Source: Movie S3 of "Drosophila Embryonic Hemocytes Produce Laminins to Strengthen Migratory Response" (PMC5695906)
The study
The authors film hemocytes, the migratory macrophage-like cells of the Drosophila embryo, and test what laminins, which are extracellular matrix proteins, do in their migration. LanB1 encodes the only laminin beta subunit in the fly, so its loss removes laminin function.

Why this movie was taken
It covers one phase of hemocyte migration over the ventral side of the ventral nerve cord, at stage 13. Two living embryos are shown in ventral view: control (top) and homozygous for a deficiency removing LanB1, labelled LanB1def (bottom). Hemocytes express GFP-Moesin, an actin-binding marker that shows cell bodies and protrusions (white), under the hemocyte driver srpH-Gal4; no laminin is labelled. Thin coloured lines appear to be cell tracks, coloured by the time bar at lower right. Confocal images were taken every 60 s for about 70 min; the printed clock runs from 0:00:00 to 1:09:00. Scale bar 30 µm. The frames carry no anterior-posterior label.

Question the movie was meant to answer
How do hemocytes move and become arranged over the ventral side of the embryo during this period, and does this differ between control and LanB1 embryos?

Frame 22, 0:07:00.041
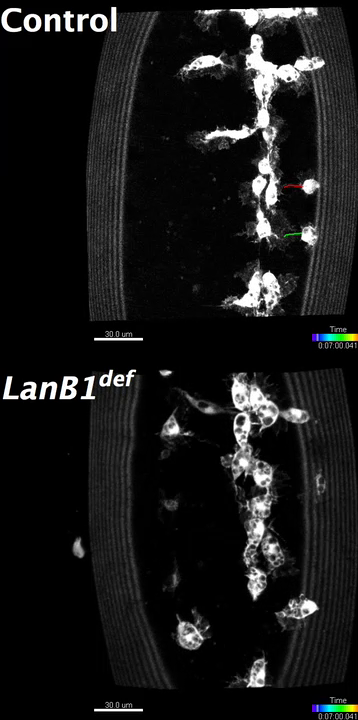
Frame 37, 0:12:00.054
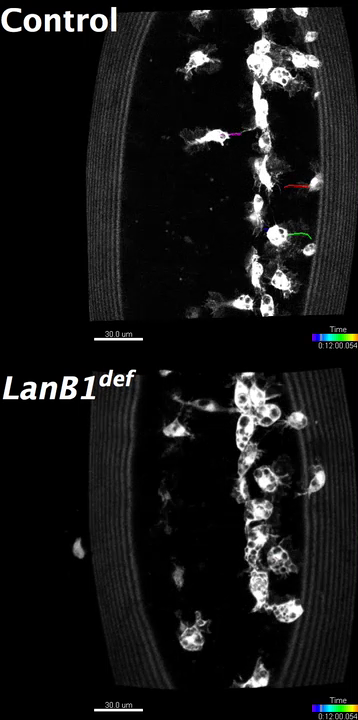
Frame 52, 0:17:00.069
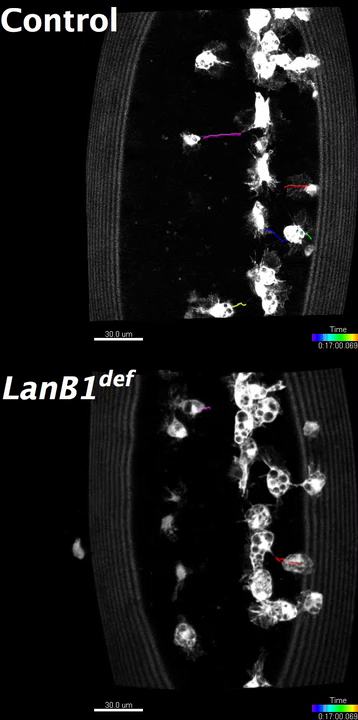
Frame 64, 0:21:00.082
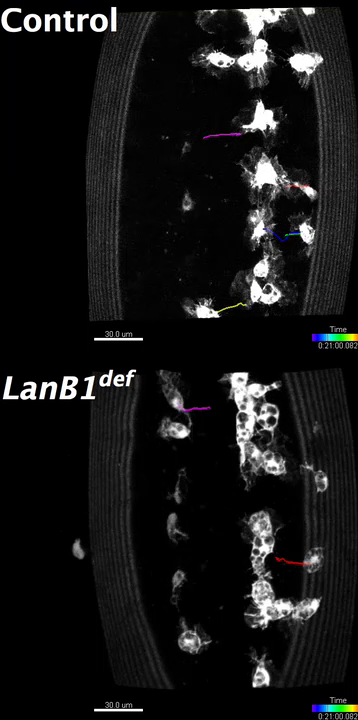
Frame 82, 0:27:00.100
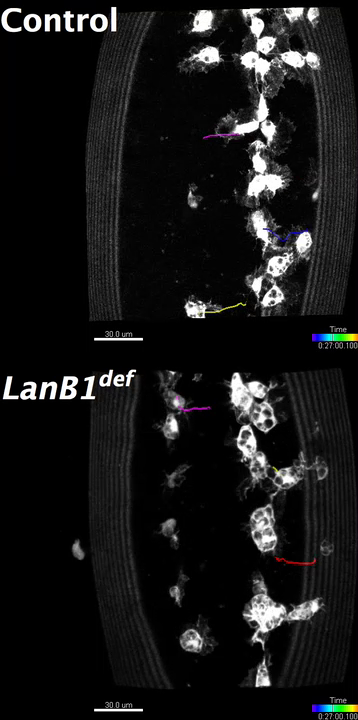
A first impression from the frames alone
One mutant lateral row fills while almost no cell is seen crossing from the midline. Frames: this row starts with about three or four cells, some dim, and becomes a nearly continuous string of roughly six or more bodies. Extra dim bodies are visible by frames 36-60. Yet the strip between the row and the midline chain stays almost empty throughout. The visible traffic is a strand and a tracked cell near the upper end (frames 1-60) and a bright transverse bridge at the cropped upper edge (about frames 100-142). Inference: much of this row comes from a deeper plane or by movement along the axis, rather than by local exit from the midline. If so, the notes' use of flank occupancy and midline signal share as evidence for laminin-independent lateral exit holds mainly for the other flank, where cells are seen leaving. A row supplied by another route would hide a migration defect.

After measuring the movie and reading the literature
A side row gains cells with few crossing
In one fly embryo lacking laminin, five blood cells were seen to join one side row in 70 minutes and only one of them was seen walking over from the midline; cells also appear in place in the normal embryo, and where they come from was not tested.

In the fly embryo, hemocytes line up along the ventral midline and then walk sideways to form a row along each edge of the nerve cord. Was one such row in the laminin-deficient embryo built that way?

What would settle it could not be run: no z-stacks, no photoconversion and no second mutant embryo are in the files. What follows is one row in one embryo, in projection.

Five newcomers could be recognised. One crossed from the midline at the upper end, one came in along the axis at the lower crop edge, and three became visible within the row, one of them perhaps a fragment. Over most of its length the strip beside the row has signal in 0.4% of pixels, against 11-31% in the other gaps, and no connected bridge at any of 70 time points; the same test finds bridges nearly always in the other gaps. With one picture a minute, missed crossings are unlikely.

The filling itself is less striking than it looks. An automatic count rises only from 5.8 to 7.2 bodies, and the row's signal is flat for an hour and then jumps. The control row also jumps then, so a late focus change is possible. The rim signal falls throughout and the rows shift by several pixels.

For the two or three in-place bodies, the best explanation is entry from below the imaged layer. Filaments brighten into bodies, and in the control a cell that did cross fades when it reaches the lateral line. But one mutant body is linked by a filament to its neighbour and may have moved along the row. A "new" cell may also be an earlier midline leaver coming back into view. The control has in-place arrivals too, cleanly at minutes 10-42, so nothing here is tied to laminin loss.

Movie S2 shows one LanB1 cell passing through the cord from its dorsal to its ventral side, and part of a second passage. Such pores are described at the midline, so a link to the lateral row is unproven.

The paper's result stands. It counts tracked midline cells, 62.2% against 29.4%, and its own track panel has one track on this flank. The useful caution is small: a filled row is not, by itself, evidence that cells crossed to it during the movie.

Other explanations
1) Earlier midline leavers that dived and reappeared. For: the row has cells at frame 1; a control crosser fades at the row. Nothing here excludes it. It is a form of depth entry: about 0.4-0.5 for at least half of the in-place bodies.
2) Embryo roll or focus drift revealing resident cells. For: flat then late-jumping row signal, midline down 25% by minute 60, rim decline, small shifts. Against: bodies appear at different times, one fades and returns, and the bottom cell does not brighten. About 0.35 as the main cause; then few cells were gained at all.
3) Movement along the row. For: 1 of 5 newcomers enters at the lower edge; filament link at y 140-175. Against: no continuous path from the top to y 185-240 in the kymograph. About 0.25 for the in-place bodies.
4) Crossing missed between pictures. Against: one picture a minute; the tracked crosser takes about 4 min for the last part of the gap; faint specks of a few grey levels stay visible in the strip, whose peak beside the two lower new bodies stays at or below 24 at every second time point checked. About 0.05.
5) A route special to laminin loss. Against: similar arrivals in the control. About 0.1.

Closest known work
PMC5695906 (opened): nearest. Same movie, reduced lateral exit in LanB1. Left as new: the note that in this row only 1 of 5 recognised newcomers crosses.
PMC4194352 (passages): review; rows arise by migration at right angles from the midline to the cord edges. No supply from depth in the passages read.
PMC2830251 (passages): cells go laterally to the edges of the cord; imaging is done at the ventral midline because hemocytes are superficial there and ordinary confocals do not reach deep. Makes depth loss likely; does not describe in-place arrival.
PMC7428013 (passages): macrophages in midline pores spanning the cord at stage 15. A known dorsal-ventral route, but at the midline.
PMC3744071 (pupal) and PMC11802916: opened, nothing relevant.
Wood 2006, Comber 2013 and Evans 2010 were not found in the open collection and were not read.

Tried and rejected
Automatic body count: too noisy to number arrivals. Static specks as a focus standard: one usable speck, 3.5 rising to 8.4 then 3.8, which does not show a stable focus. Control strip beside its in-place body (y 180-215): steady background of about 15-44 for minutes 0-52, then 62-83 at minutes 54-56, before the late control body at minute 66, so that later one may have crossed; only the early body (minutes 10-42) is clean. Movie S2 first attempt failed for memory and was rerun. mmc5 and mmc8 cannot test the row; mmc14 opened, not viewed. Literature searches without a direct match: checks.

